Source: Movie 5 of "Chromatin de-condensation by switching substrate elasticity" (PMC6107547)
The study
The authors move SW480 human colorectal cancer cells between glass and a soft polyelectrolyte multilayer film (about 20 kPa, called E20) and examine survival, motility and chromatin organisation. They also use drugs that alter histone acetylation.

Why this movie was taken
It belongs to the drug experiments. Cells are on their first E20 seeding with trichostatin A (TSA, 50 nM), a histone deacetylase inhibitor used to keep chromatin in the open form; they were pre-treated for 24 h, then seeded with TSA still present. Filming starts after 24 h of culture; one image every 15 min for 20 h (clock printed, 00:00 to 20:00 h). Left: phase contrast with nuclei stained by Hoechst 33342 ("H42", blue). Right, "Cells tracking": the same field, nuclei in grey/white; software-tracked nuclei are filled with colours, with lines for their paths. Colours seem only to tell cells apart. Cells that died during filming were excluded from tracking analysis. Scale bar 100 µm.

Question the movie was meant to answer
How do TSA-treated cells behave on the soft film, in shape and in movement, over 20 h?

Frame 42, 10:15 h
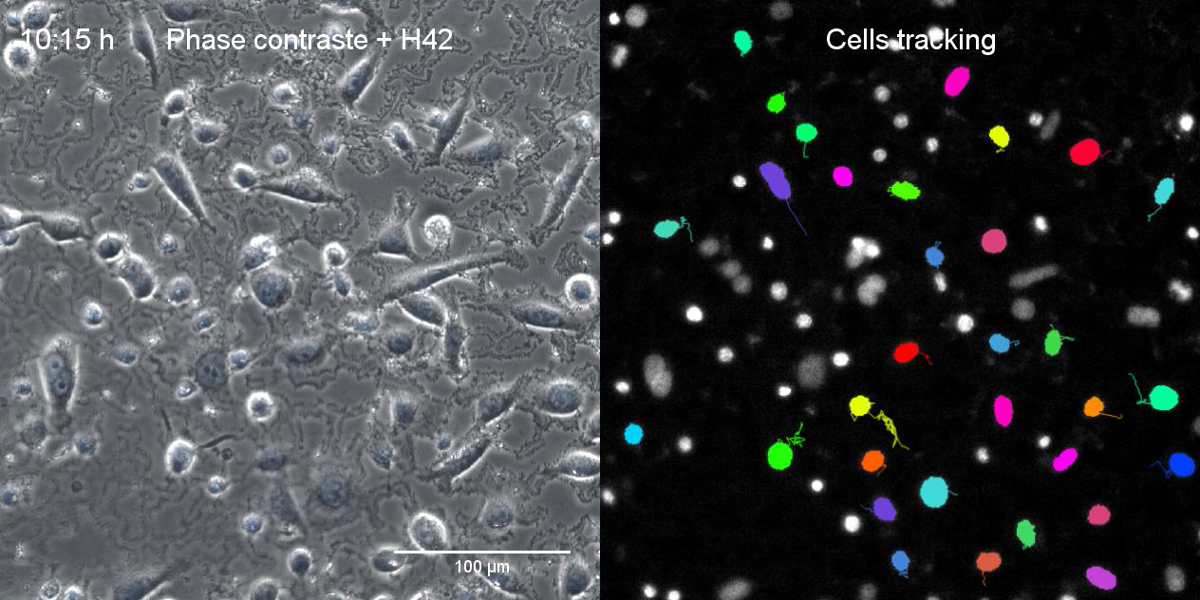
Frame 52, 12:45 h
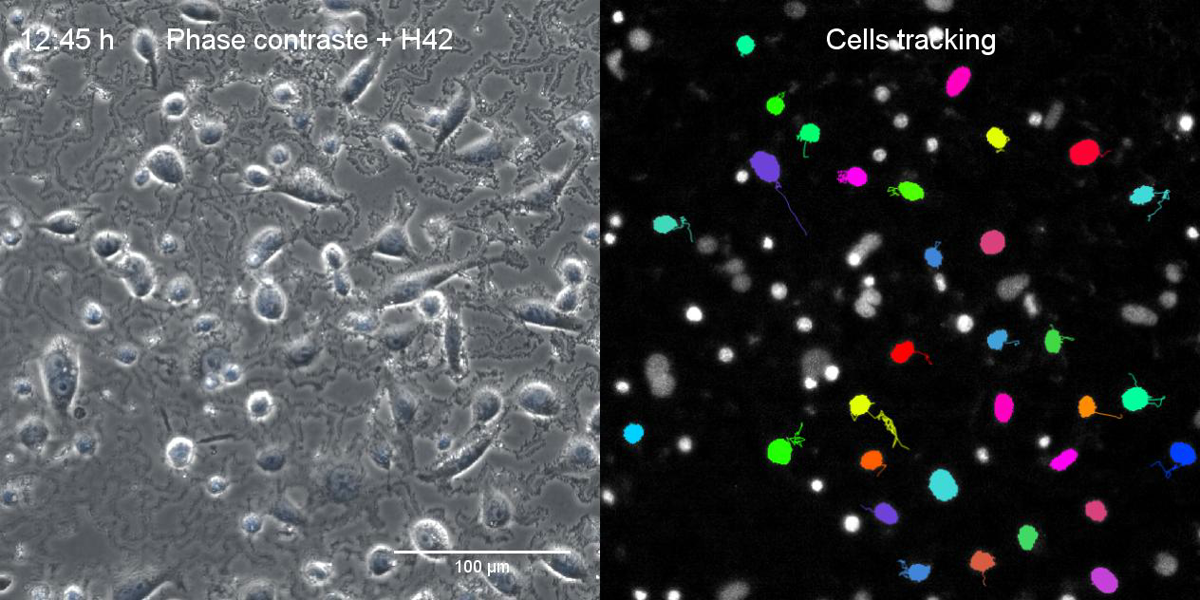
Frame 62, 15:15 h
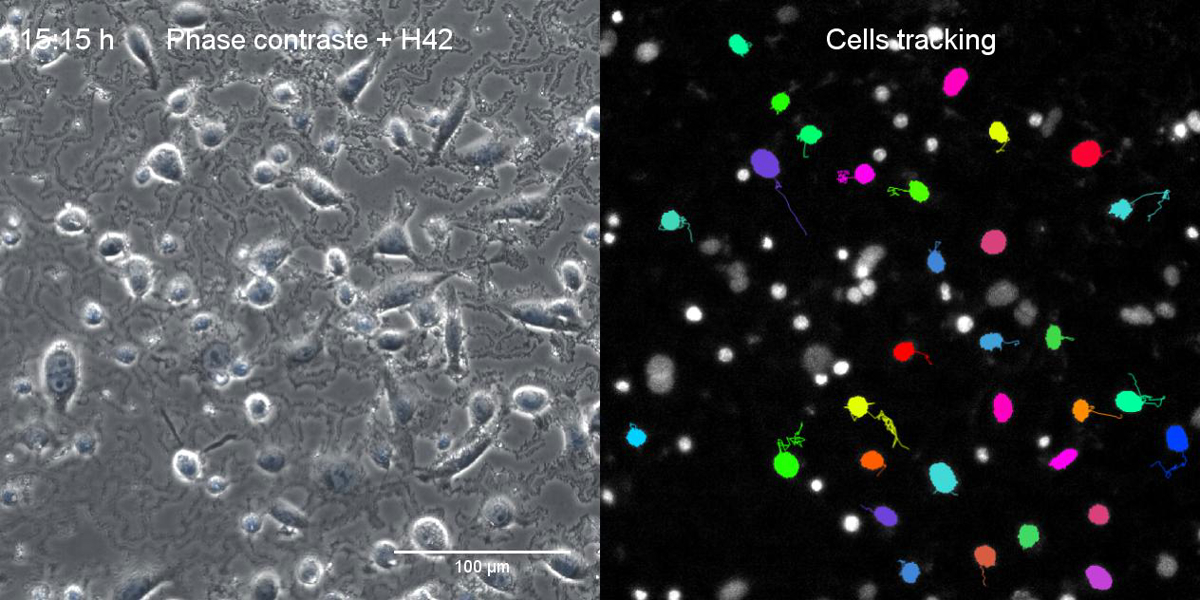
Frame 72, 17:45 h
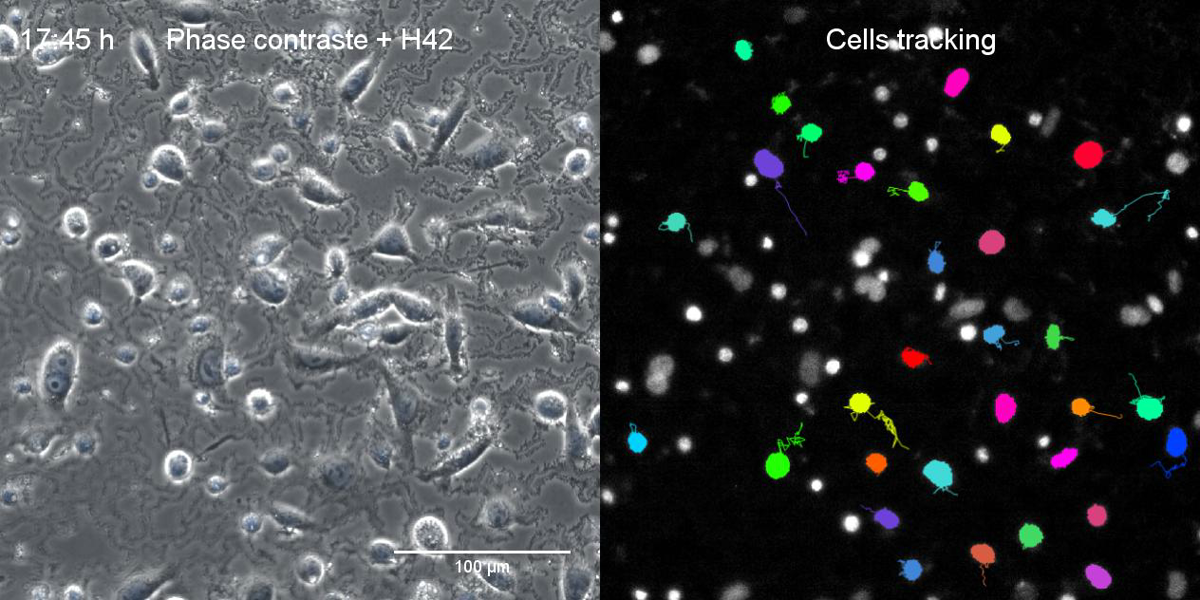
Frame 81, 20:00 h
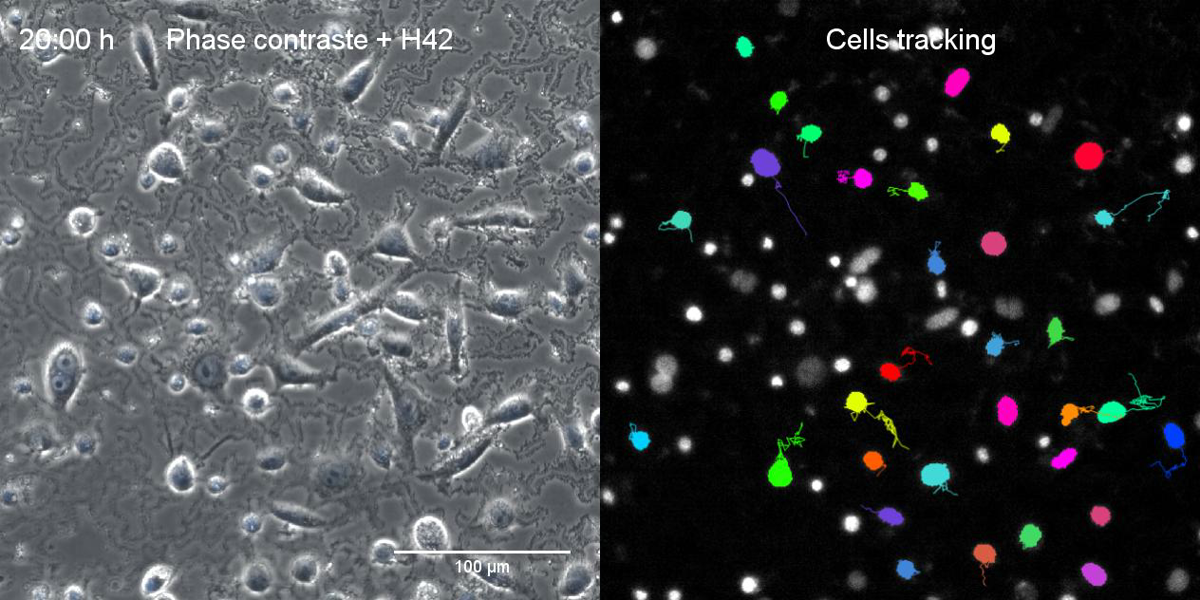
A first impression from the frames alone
Delayed metaphase, brief separation, then one lobed nucleus that smooths out. A bar-like plate persists to 13:15 h, the chromatin parts at 13:30 h, and by 14:15-14:45 h it is a compact cluster with several lobes. This later becomes one dim, smooth oval nucleus. That suggests a furrow that regressed with chromatin rejoining into one restitution-like nucleus, not two stable nuclei. The several lobes also allow a multipolar or missegregating spindle. Lasting effects of HDAC inhibition on mitosis and weak substrate grip are both plausible causes.

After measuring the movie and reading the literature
Dividing cell splits, then melts back together
One drug-treated cancer cell on a soft film parted its chromosomes and pinched nearly in two, then within about 45 minutes became one cell again with about 93% of its DNA signal; 6 of 9 untreated cells followed on glass clearly did the same, so neither the drug nor the soft film is needed for it.

What could not be tested comes first: no movie lacks Hoechst or excitation light, none has a membrane or spindle marker, and divisions were scored only in this movie (two) and in Movie 1 (nine). Cause is therefore inferred.

The event itself is clear in one cell. A spread, untracked SW480 cell rounds at 11:00 h, holds a bar-like plate to 13:15 h, and at 13:30 h shows two chromatin masses in two lobes with a deep constriction. By 14:15 h a single rim encloses everything, and the cell later spreads as one. Integrated Hoechst is 38,040 before mitosis, 39,960 on the plate, 36,650 in the cluster and 35,550 at the end. Keeping 93% shows that neither daughter's chromatin left. It does not by itself exclude overlap in depth; the single phase outline for over five hours argues against that. The border with a touching neighbour and a slow 7% decline limit the precision. No stage shift or repeated frames explain it. I accept furrow regression.

A single restitution nucleus is not shown: a groove is visible again in the last frame, so two apposed nuclei remain at least as likely. A multipolar spindle is not favoured, because there is one bar and two anaphase masses.

The proposed causes meet a strong control. Movie 1 is glass without drug. Of nine untracked divisions followed there by eye, six clearly constrict and return to one cell with paired nuclei, two probably do and one completes. TSA and soft film are thus not required, though either might still contribute here. Against an inevitable shared effect, a second division in the TSA movie completed, and regression on glass was often slower than in the target. Dye and light, or an intrinsic weakness of SW480, are both possible; Hoechst was 2 ug/mL with an image every 15 min for 20 h. The plate was longer-lived than in the other TSA division (eight frames against three), but that is one cell each.

The parts of the source paper I opened, including both figures of the TSA experiment, do not report this. The nearest opened paper, the group's 2013 study of SW480 on the same films, describes segregation errors with cytokinesis completed. Cells made binucleate by furrow regression are a well-known kind (established knowledge). What remains is an unreported instance and a caution: at least six regressions occur in the glass control movie, so division failure in this data set should not be credited to TSA. A dye-free phase control and membrane imaging in depth would settle cause and nuclear number.

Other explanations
1) TSA effect. For: TSA present; plate seen in 8 frames (f47-54), against 3 (f42-44) in the other division followed here. Against: 6 of 9 regress on glass without TSA; the other TSA division completed. As necessary cause of this event about 0.15; for the delay, n=1, cannot tell.
2) Weak substrate grip. Against: regression on glass; the group reports beta1-integrin and actin at the mid-zone on E20 as on glass. About 0.1. Untreated 1st-E20 divisions were not scored, so no direct test.
3) Two daughters overlapping in depth. For: 2D view, final groove; conserved Hoechst would also fit overlap and does not exclude it. Against: one rounded rim at f58, one spread outline for over 5 h, no later separation. About 0.05.
4) Fusion of fully separated sisters. Not excluded at 15 min sampling; about 0.03.
5) Multipolar spindle as an added feature. For: four lobes at f56, side mass near the early plate. Against: one bar plate and two masses at f55. About 0.1-0.15.

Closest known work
PMC3805547 (opened by passages) is the nearest: same group, SW480 on glass, E50 and E20. Lagging chromosomes in 4.8%, 11% and 13% of mitoses; 10% of cells on E20 achieve mitosis in 2.5 h; cytokinesis of cells with segregation errors described as completed. Same cells and film; differs in no TSA and in no regression in the passages read. Its 2.5 h movies may be too short to see late regression.
PMC10620154 (abstract only): strong light prolongs mitosis; fits the delay, not the regression.
PMC11468280 (abstract opening only): Hoechst 33342 toxicity in live imaging.
PMC12217976 (abstract opening only): BLM-deficient cells with anaphase bridges abandon cytokinesis.
PMC5438690 (abstract opening only): binucleation in tumour spheroids.
Left as new: only an unreported instance of furrow regression in these SW480 movies.

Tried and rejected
Automatic tracking merged target and neighbour; replaced by watershed. Automated search for metaphase-like objects in five movies flagged the target (f43-56) but gave too many false hits (edges, text, pyknotic nuclei) to count divisions, so no frequency comparison between conditions was possible. A shrinking nucleus near phase x 339, y 290 is pyknosis; a lobed nucleus near x 268, y 280 shows no division. Checks failed on an import. Dropped from my first draft: the claim that many untracked nuclei come from failed divisions, which I had not counted.

